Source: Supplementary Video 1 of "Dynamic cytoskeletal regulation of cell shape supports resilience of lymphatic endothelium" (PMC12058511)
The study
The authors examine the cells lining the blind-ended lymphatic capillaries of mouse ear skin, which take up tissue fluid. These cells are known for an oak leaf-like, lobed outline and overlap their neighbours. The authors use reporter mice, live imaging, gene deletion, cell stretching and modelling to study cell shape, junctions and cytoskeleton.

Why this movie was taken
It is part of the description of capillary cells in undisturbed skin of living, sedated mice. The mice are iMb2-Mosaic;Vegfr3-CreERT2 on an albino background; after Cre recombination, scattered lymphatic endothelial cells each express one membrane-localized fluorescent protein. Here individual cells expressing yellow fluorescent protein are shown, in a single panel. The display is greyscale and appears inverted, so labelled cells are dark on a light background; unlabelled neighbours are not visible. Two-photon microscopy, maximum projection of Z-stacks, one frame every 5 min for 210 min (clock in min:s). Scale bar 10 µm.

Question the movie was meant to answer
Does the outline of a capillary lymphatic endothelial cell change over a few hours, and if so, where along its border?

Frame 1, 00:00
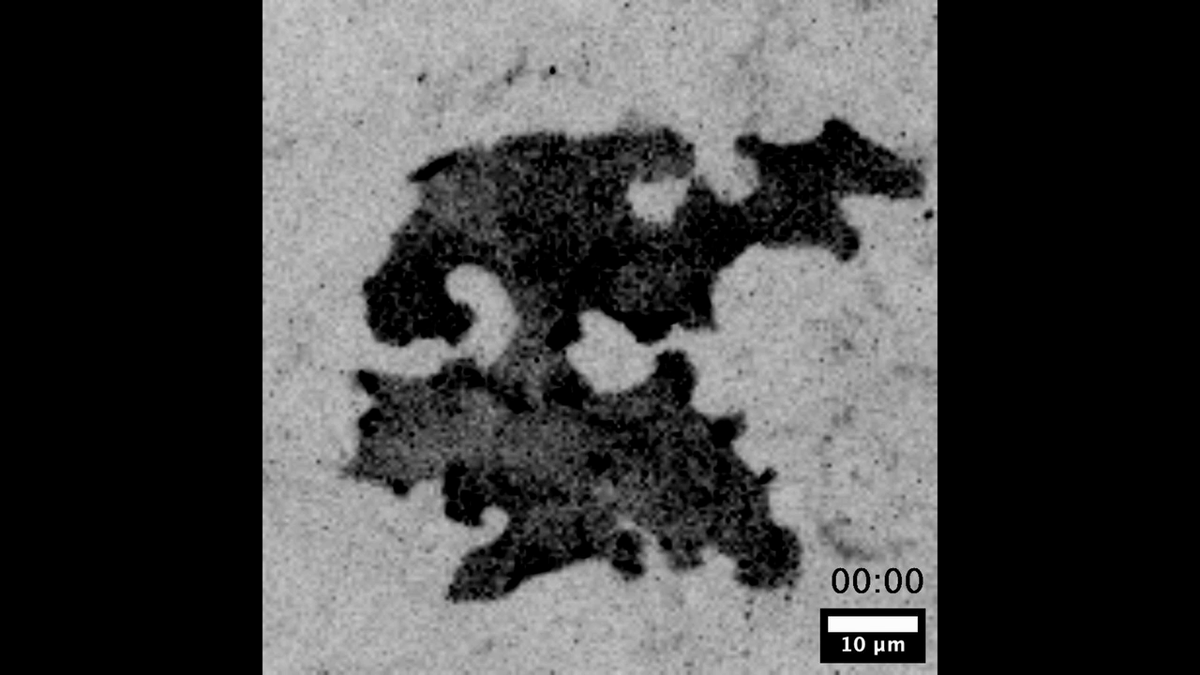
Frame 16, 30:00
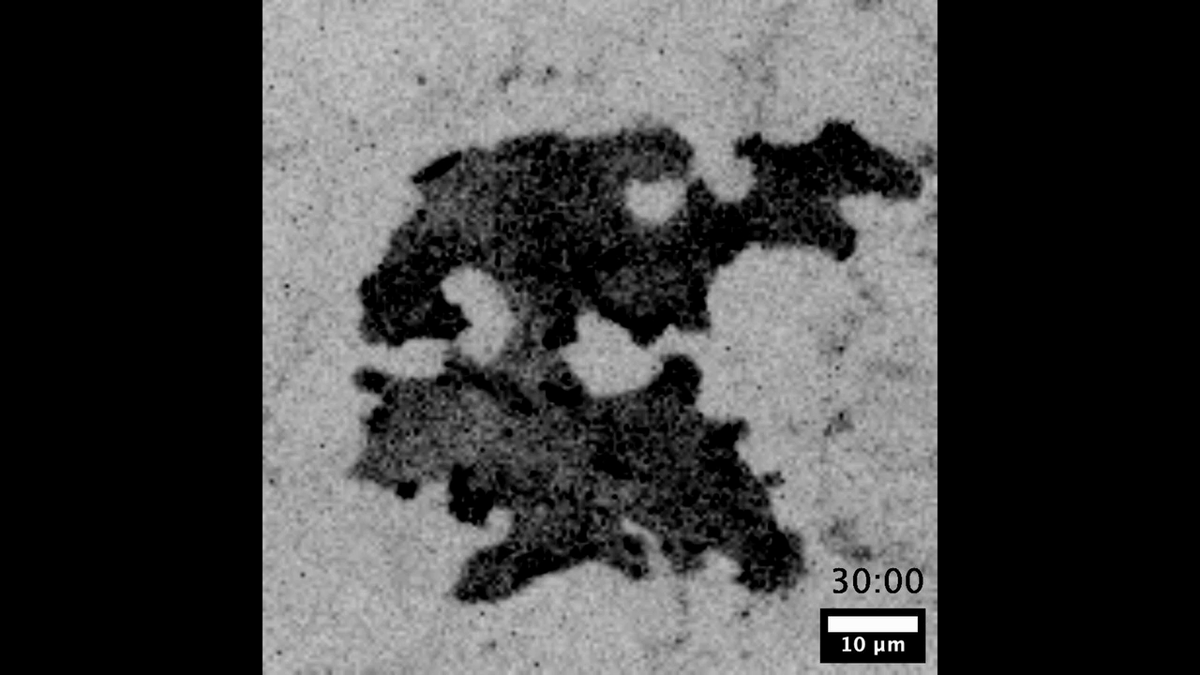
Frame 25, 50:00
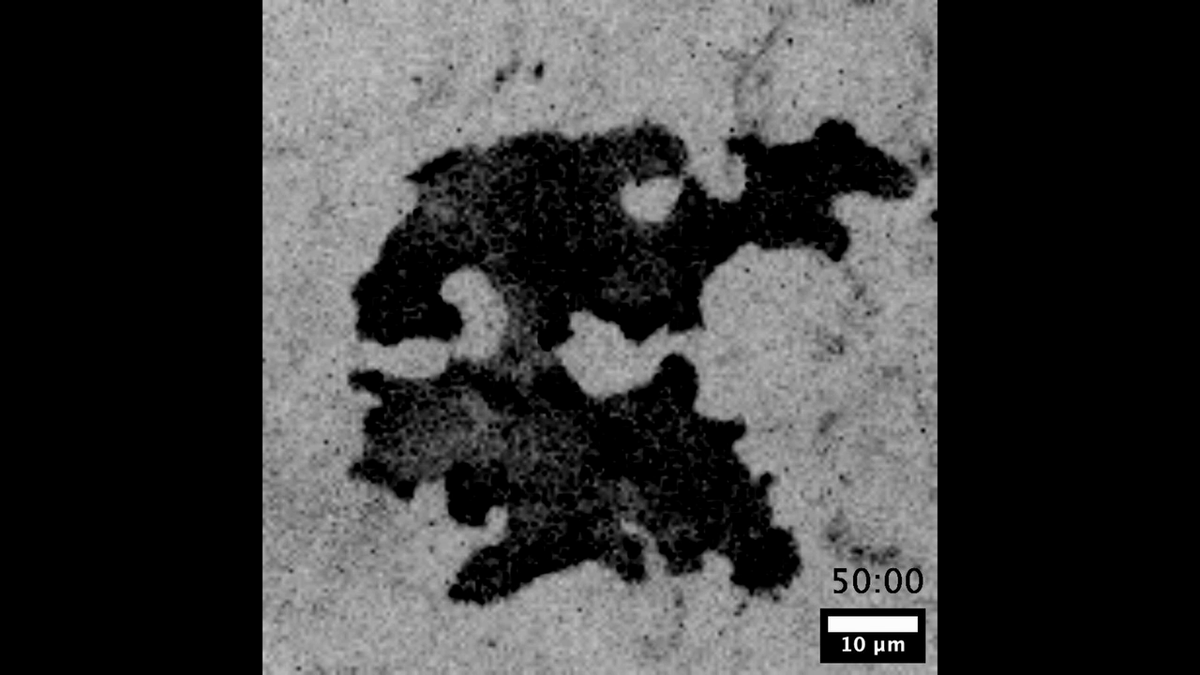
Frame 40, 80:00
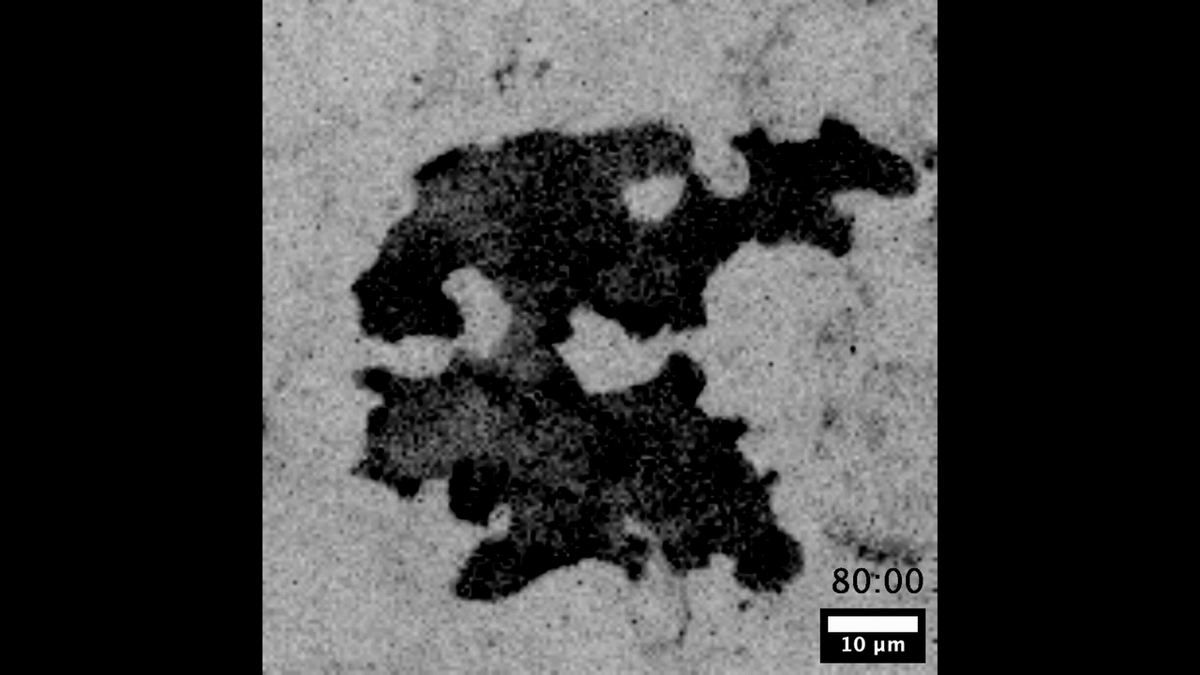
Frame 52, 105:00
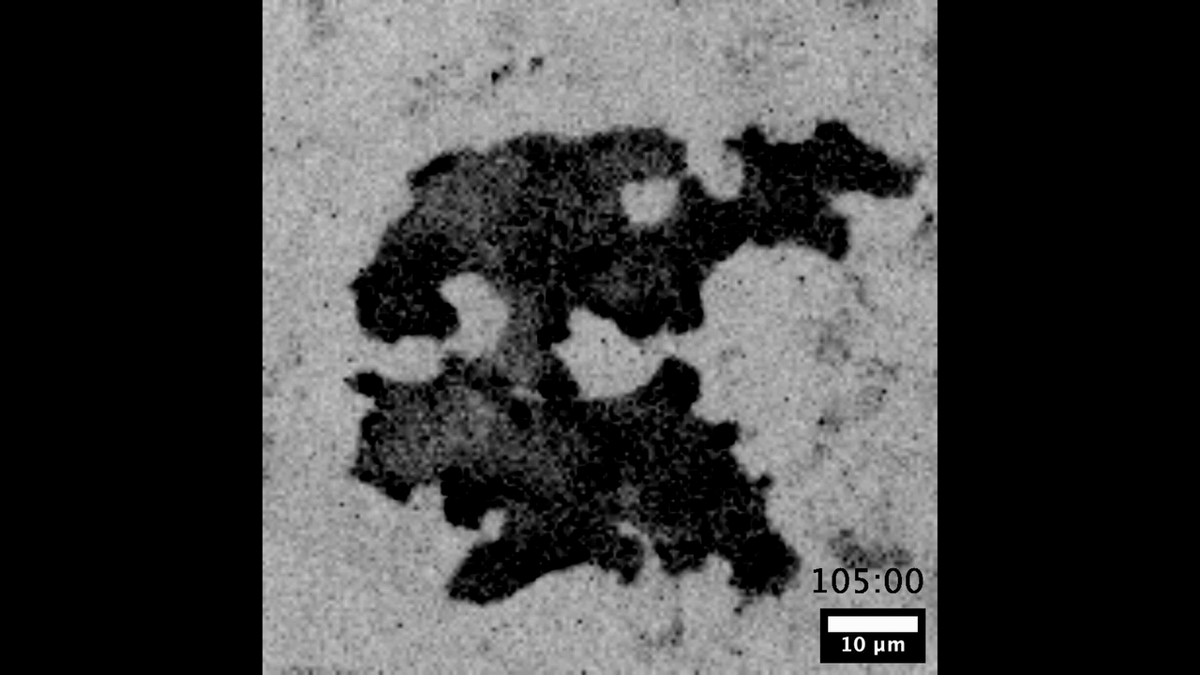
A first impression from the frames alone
The enclosed pocket could be a late stage of a bay closing around a neighbour's lobe. Seen: the labelled border contains several narrow-necked, round-ended bays, and the pocket has a corner pointing at the nearby notch across a very thin membrane strip. The corner is sharp early, rounder near 30-50 min and sharp again near 80-85 min, while the strip persists. Inference: bay necks that pinch repeatedly might sometimes seal, by overlap of the cell's own lobes or by self-fusion, and trap a neighbour's lobe as an intracellular-looking hole. A hole made by a passing immune cell, or an overlap seen only in projection, are alternatives. No closure from open bay to pocket was seen here.

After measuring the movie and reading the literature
A pocket's thin wall thickens within an hour
In living mouse ear skin, one pale pocket in the outline of labelled lymphatic lining cells is at first parted from a neighbouring notch by an edge too fine to tell open from closed, and within about an hour a wider labelled strip stands there; whether a gap closed or a thin bridge thickened cannot be told.

The cells lining lymphatic capillaries have lobes and bays. The first reader saw a closed pale pocket beside a notch and proposed that such pockets are bays that have sealed. The deciding test does not settle this: a model fit cannot separate an early open gap from an early thin bridge. The movie also has one colour and no depth, so overlap, touching and fusion cannot be told apart, nor what fills the pocket.

What is seen is one event in one pocket. The pocket keeps its size, about 28-35 µm², for 210 min. For the first 35 min the wall between pocket and notch is at the resolution limit and reads above half brightness in 8 of 8 time points. Between 40 and 60 min it gains label, and it reads below half level in 31 of 31 points from 60 min. Taking every third point, because the authors average three frames, gives the same split. The wall widens from about 0.6 to about 2 µm, with partial thinning at 85-115 min. So the reader's 'strip persists' is too simple, and the corner is bluntest later than stated.

Controls are mostly but not wholly supportive. Brightness-matched early and late frames still differ, 98 against 53 grey levels. The central bay and notch mouths stay open. Against this, the hooked bay mouth dips to 0.55 and recovers, and a solid bridge darkens at 60-80 min, so display gain deepens that dip. None of 4 other bays sealed. Two further movies cannot test it.

The ordinary reading is lobe remodelling: two edges met, or a thin bridge thickened. The final width is within the overlap widths the authors measured. The labelled area is about two adult cells, with the pocket in the upper one; same-cell contact is likely but unproven.

The paper reports lobe remodelling in this movie and stable concave regions. I found no mention of sealing. Extended Data Fig. 3a shows one outline whose bay is open, ring-like, open and nearly enclosed over 12-41 weeks, which suits reversible contact, though it may be two cells. Endothelial self-fusion and sealing of transcellular holes are known elsewhere, but neither is shown here. What remains new is the hour-scale course of one pocket wall, a small addition to reported lobe dynamics. Two-colour stacks kept in depth would decide.

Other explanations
1. Thin bridge that thickens: about 0.45; fits the early frames as well as a gap does. 2. Depth: edges at different heights shifting under a maximum projection; about 0.2 as main cause. Slow drift of about 1.7 µm, no z data; other mouths do not change together. 3. Display gain: explains part of the 60-80 min dip (solid bridge fell too) but not the matched early-late difference; about 0.05 for the whole. 4. Two or three YFP cells: total labelled area 1,848 µm² is about two adult cells of roughly 900 µm² read from Fig. 2d. Cutting at the bridge gives upper 960-1,060, lower 750-850 µm², so one upper cell is favoured, but a third cell as the right arm (about 0.3) would make this a two-cell contact, not a self-contact. 5. Immune-cell hole: about 0.03; pocket keeps size and place for 210 min. 6. Self-fusion: about 0.05; no evidence.

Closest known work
Nearest: PMC12058511 (source, opened): lobe and overlap remodelling reported; an enclosed bay visible in Extended Data Fig. 3a but not discussed. What is left as new is only the hour-scale time course of one pocket wall. PMC4401649 (opened, passages): self-fusion of zebrafish blood endothelial cells in pruning; different vessel and process, and fusion is not shown here. PMC8185649 (opened, passages): endothelial cells seal transcellular holes with WAVE; the hole itself closes, here the pocket stays. Not opened, search abstract only: PMC6119192 (oscillating junction-based lamellipodia), PMC11294460 (dendritic cells cross lymphatic endothelium at multicellular junctions).

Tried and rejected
Gap-or-bridge model fit: undecided, and the late fit was worse (residual 0.11-0.12), so its widths are not used. Lower-left bay as a second closing case: the fixed seed drifted into the cell; aligned contours stay open. Small 'closed pockets' of 1.5-4 µm² in a check: mostly pale-cell noise. Rank test of a check: not relied on, frames are averaged and one event. Gain as the whole cause: rejected, as part of the 60-80 min dip: kept.

